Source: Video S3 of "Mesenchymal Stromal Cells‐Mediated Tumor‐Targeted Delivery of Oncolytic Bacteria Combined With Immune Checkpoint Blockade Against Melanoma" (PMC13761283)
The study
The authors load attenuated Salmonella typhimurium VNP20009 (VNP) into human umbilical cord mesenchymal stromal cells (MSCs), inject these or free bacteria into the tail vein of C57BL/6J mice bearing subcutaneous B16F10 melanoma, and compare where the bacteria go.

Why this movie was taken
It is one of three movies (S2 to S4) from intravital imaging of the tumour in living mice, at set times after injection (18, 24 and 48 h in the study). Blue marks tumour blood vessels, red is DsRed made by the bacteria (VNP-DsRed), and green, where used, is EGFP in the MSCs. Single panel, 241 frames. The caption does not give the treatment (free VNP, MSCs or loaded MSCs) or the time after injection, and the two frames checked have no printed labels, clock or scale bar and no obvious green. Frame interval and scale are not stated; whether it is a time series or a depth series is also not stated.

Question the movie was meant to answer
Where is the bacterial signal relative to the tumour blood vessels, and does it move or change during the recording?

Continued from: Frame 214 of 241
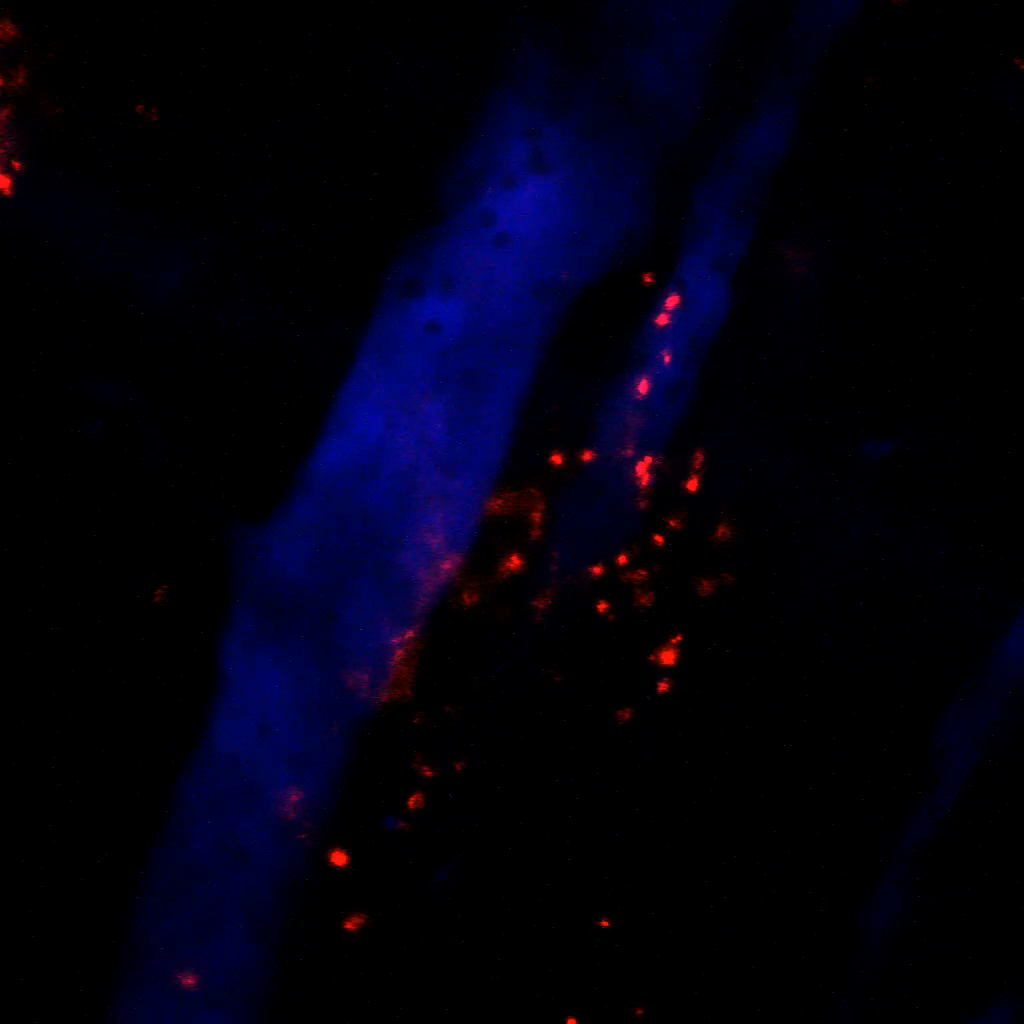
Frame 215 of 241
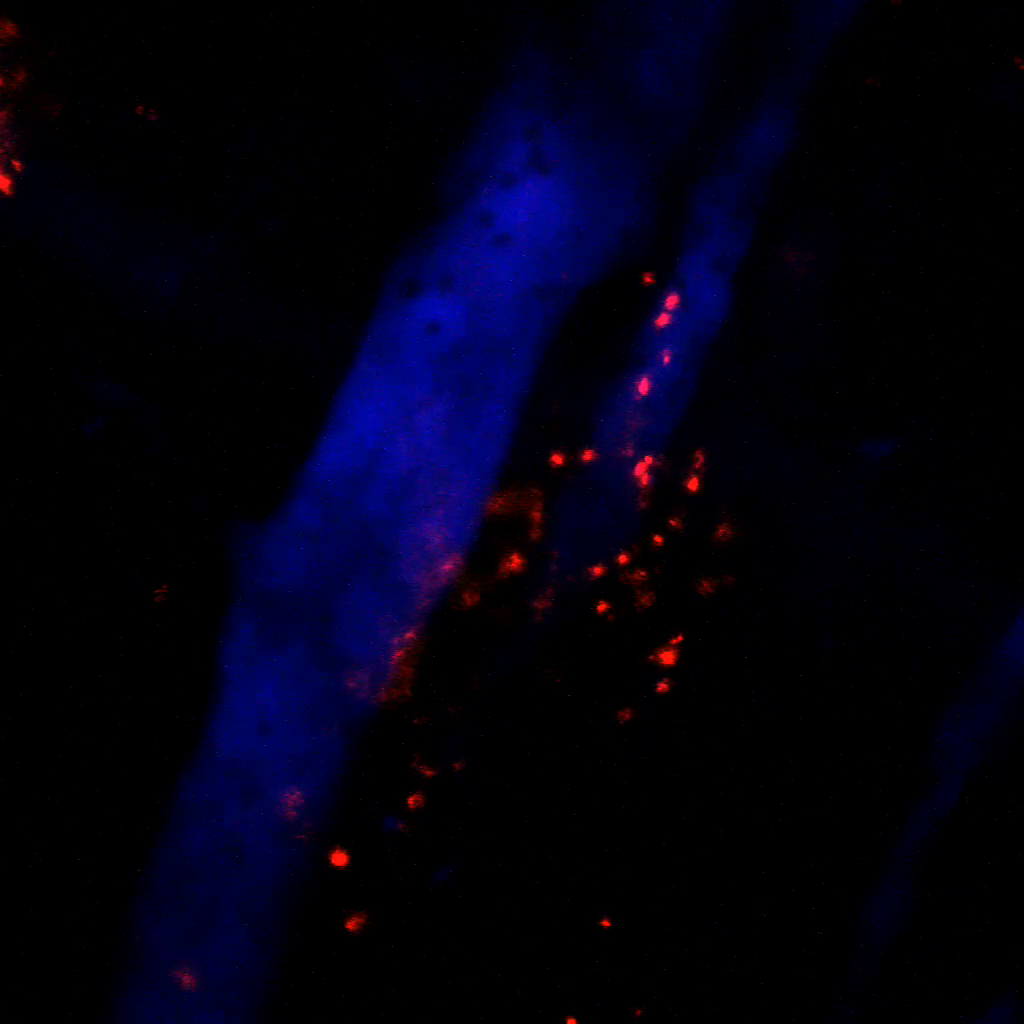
The bacteria do not visibly change across this single frame step. DsRed puncta along the narrow vessel and in the perivascular tissue keep their positions and approximate brightness, so they are still probably held by vessel wall, matrix or stationary host cells.

The DsRed-channel haze over the wide vessel's flank spreads a little more diffusely into the lumen in one frame, while the bracket-shaped deposit just outside keeps its form. That is flicker around a fixed site and gives no sign of bacteria entering the blood.

The label's fine mottling between the dark gaps shifts downstream by just under half a gap's diameter, which is blood moving past. The gaps themselves stay in place, as arrested cells would, including the faint one near the edge facing the narrow vessel.

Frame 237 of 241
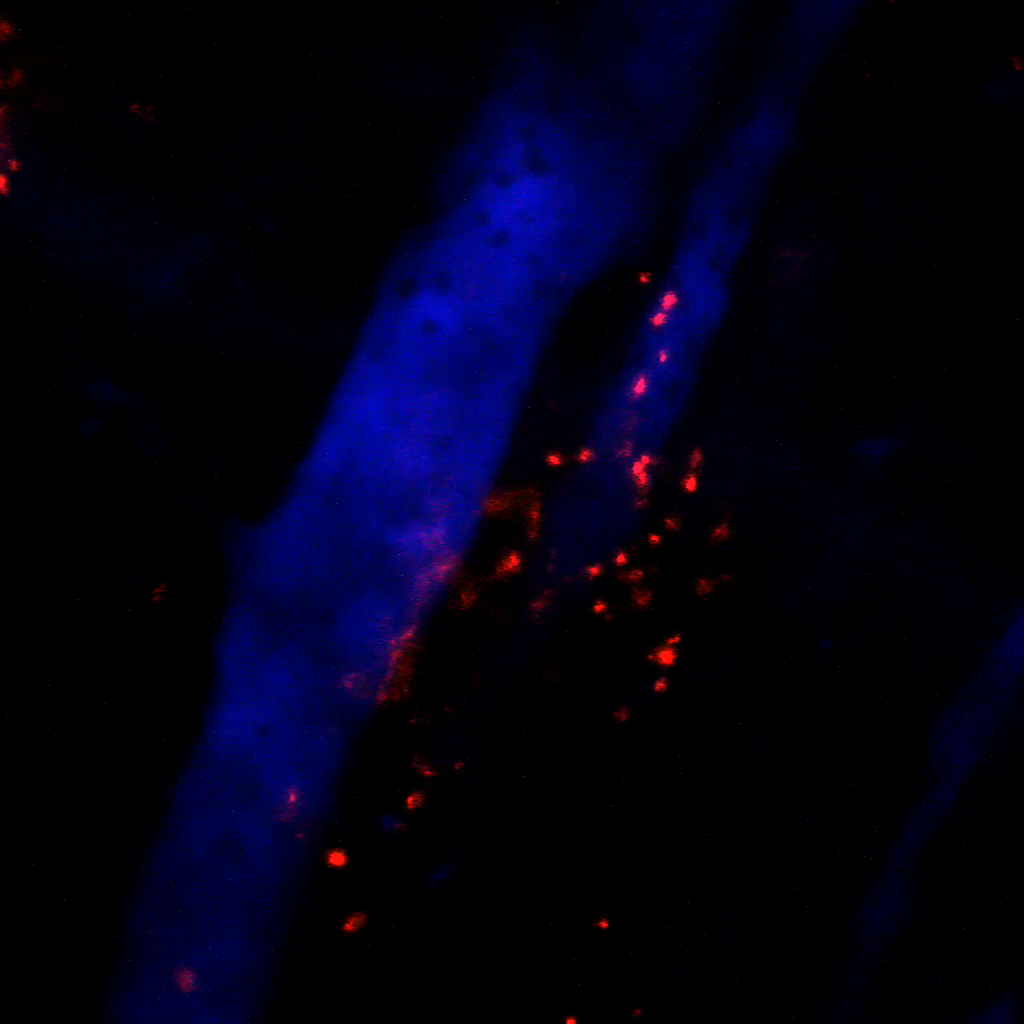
The bacteria are still lodged where they were after these twenty-two frames, close to the end of the recording. DsRed puncta along the narrow vessel and in the perivascular tissue keep their spacing, and none visibly divides, leaves or crosses a vessel edge. At this frame the whole tissue jerks sideways by about a quarter of a punctum's width, and the puncta, vessels and upstream dark gaps shift with it. Like the two earlier jerks, it is probably a breath or twitch, and it supports bacteria and arrested cells both being held by the tissue or vessel wall.

The faint gap near the edge facing the narrow vessel is still at its site. The DsRed-channel haze draws back toward the flank after reaching upstream, and the upstream weak deposit over the wide vessel looks more compact. Both sites flicker as blood passes, so neither shows bacterial release or growth. Slow multiplication cannot be excluded.

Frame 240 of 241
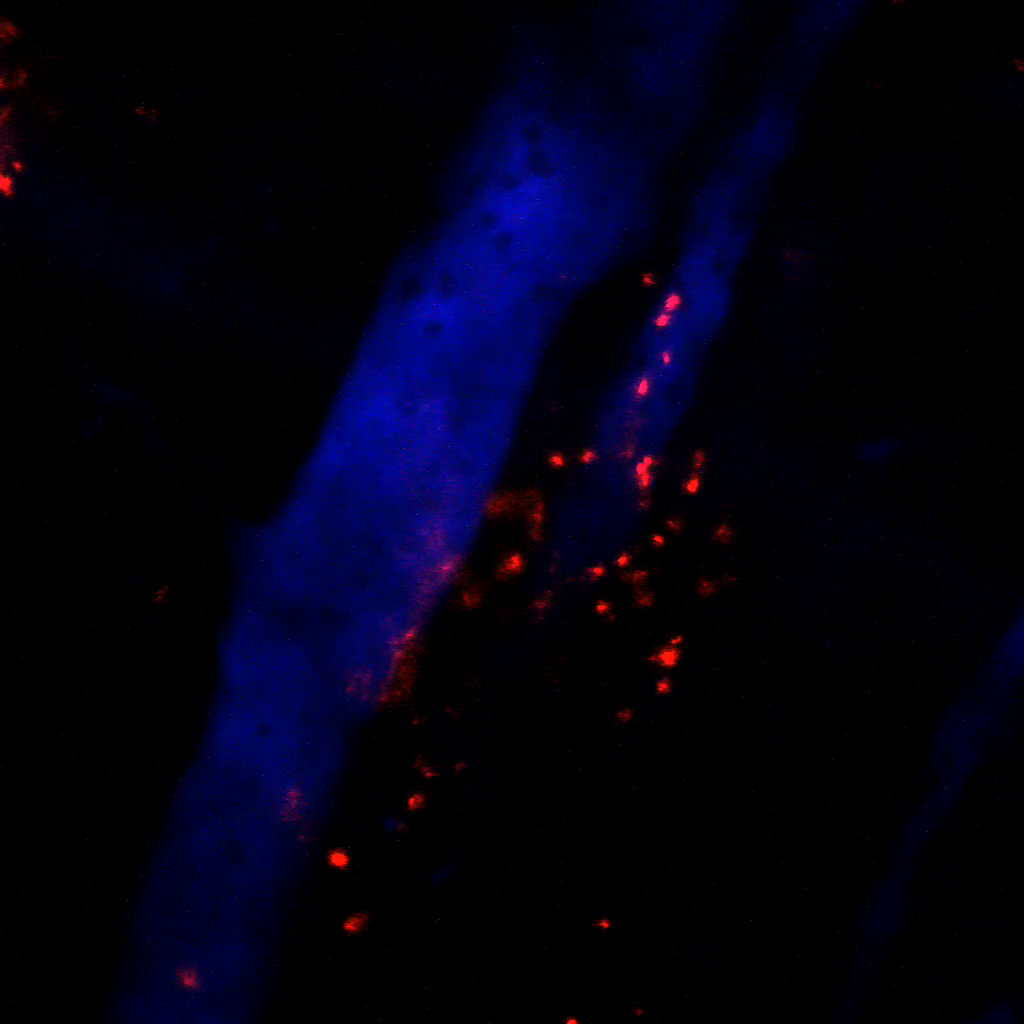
The bacteria end the recording essentially where they began it. Over these three frames the tissue settles back from its jerk, and DsRed puncta along the narrow vessel and in the perivascular tissue return with the vessels and the upstream dark gaps. They still behave as deposits held by vessel wall, matrix or stationary host cells, and the gaps as arrested cells.

The DsRed-channel haze again spreads as fine speckle into the wide lumen, and the upstream weak deposit over that vessel loosens from compact to grainy. Both have done this before and recovered, so neither shows shedding into blood.

For the movie's question, most bacterial signal lies outside the vessels and does not redistribute, although blood flows through the wide vessel throughout. The one object seen to make slow headway is a label-free cell in the narrow vessel, over about half its diameter. Whether the row along that vessel is inside it or on its wall, whether host cells hold the bacteria, and whether blood moves in the narrow vessel remain unresolved.

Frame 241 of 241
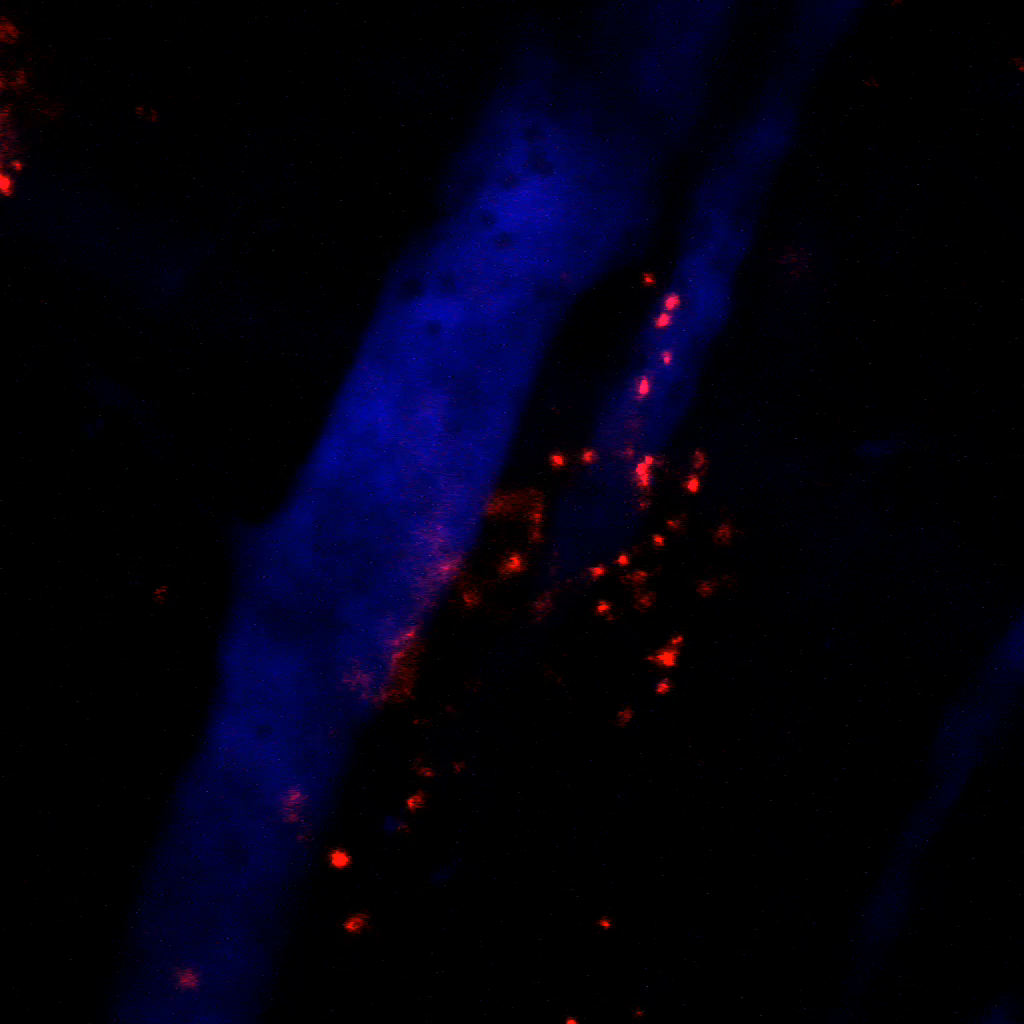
The bacteria do not change across this last single-frame step. DsRed puncta along the narrow vessel and in the perivascular tissue keep their positions and spacing, so vessel wall, matrix or stationary host cells still probably hold them.

A very fine DsRed-channel speckle now also lies thinly over the brightly labelled upstream part of the wide vessel, away from the flank where the haze sits. Similar speckle recurs whenever the video encoding refreshes, so it is detector noise or label spillover and not bacteria released into blood. The stronger haze at the flank keeps its place, so a weak fixed source there remains possible.

The upstream dark gaps persist, as arrested cells would, including the faint one facing the narrow vessel, while the blood pattern takes one more step downstream. This step adds no evidence of bacterial movement or growth.

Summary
VNP injected into the circulation, free or inside MSCs, must reach the tumour through its blood vessels. In another tumour, injected Salmonella stayed mostly close to vessels for the first hours before spreading and multiplying (PMC2724709). This recording shows bacteria after they have lodged, not the crossing. At frame 1, most DsRed puncta already lie outside the labelled lumens, clustered where the narrow vessel fades and beside the wide vessel, with a row overlapping the narrow one. To frame 241 they keep their places to within a tenth of their own width. Meanwhile the blood pattern in the wide vessel moves steadily, by about half a dark gap's diameter per frame, so this is a time series of a perfused vessel. Round dark gaps stay fixed against that flow and are probably leukocytes stuck to the wall. Three brief jerks (frames 73, 174 and 237) and a slow drift carry bacteria, vessels and gaps together, so vessel wall, matrix or stationary host cells probably hold the bacteria. The wide vessel shows no growing leak. Faint DsRed-channel haze at its flank flickers as blood passes.

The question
The movie answers most of this. Most bacterial signal lies outside the labelled lumens, many puncta close to vessels and some farther away, and no punctum moves relative to the tissue, divides or crosses a vessel edge. A minority overlap vessels. Two weak deposits on the wide one flicker three to four times as much as equally bright tissue deposits and dim when the label over them dims, so they are probably behind the moving blood, on the far wall or beneath it. The row on the narrow vessel does not flicker this way and cannot be placed. The frame interval is not given. In companion Video S4 the tissue recoils about every nine frames; anaesthetised mice typically breathe 40 to 80 times a minute (PMC6555631), so if these recoils are breaths and this movie ran at the same rate, it lasts only about 20 to 40 seconds. Stillness therefore excludes swimming and carriage in blood, not growth or slow migration. The movie cannot compare treatments, and the absence of obvious EGFP does not identify one.

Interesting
1. Puncta gather where the narrow vessel fades and line up on it, and the narrow vessel shows none of the coherent flow seen in its wide neighbour. Bacteria may have stuck or left at a slow segment; Salmonella are reported to adhere to vessel walls at low flow (PMC2724709). The vessel may instead simply leave the focal plane, or its flow may escape this measure. Depth stacks with wall staining and fast line scans would test it.

2. Cell-sized gaps hold to the wide vessel's wall while blood passes, without detaching. In the narrow vessel, one gap is still at first, then from about frame 80 creeps along the wall by roughly 0.6 of its diameter, away from the faint end; its neighbours hardly move. I am confident of both movements, less so that the cells are leukocytes. VNP does recruit neutrophils into B16F10 tumours, and they take up the bacteria (PMC13042452). Labelled neutrophils and monocytes would settle it.

3. A diffuse bracket-shaped signal sits just outside the wide vessel, near the flank haze. The haze points upstream, so it is not bacteria washed off. Perivascular macrophages holding bacteria or DsRed could produce both; so could autofluorescence. Confidence is low. Macrophage labelling, DsRed-negative controls, spectral imaging and a bacterial viability reporter would help.

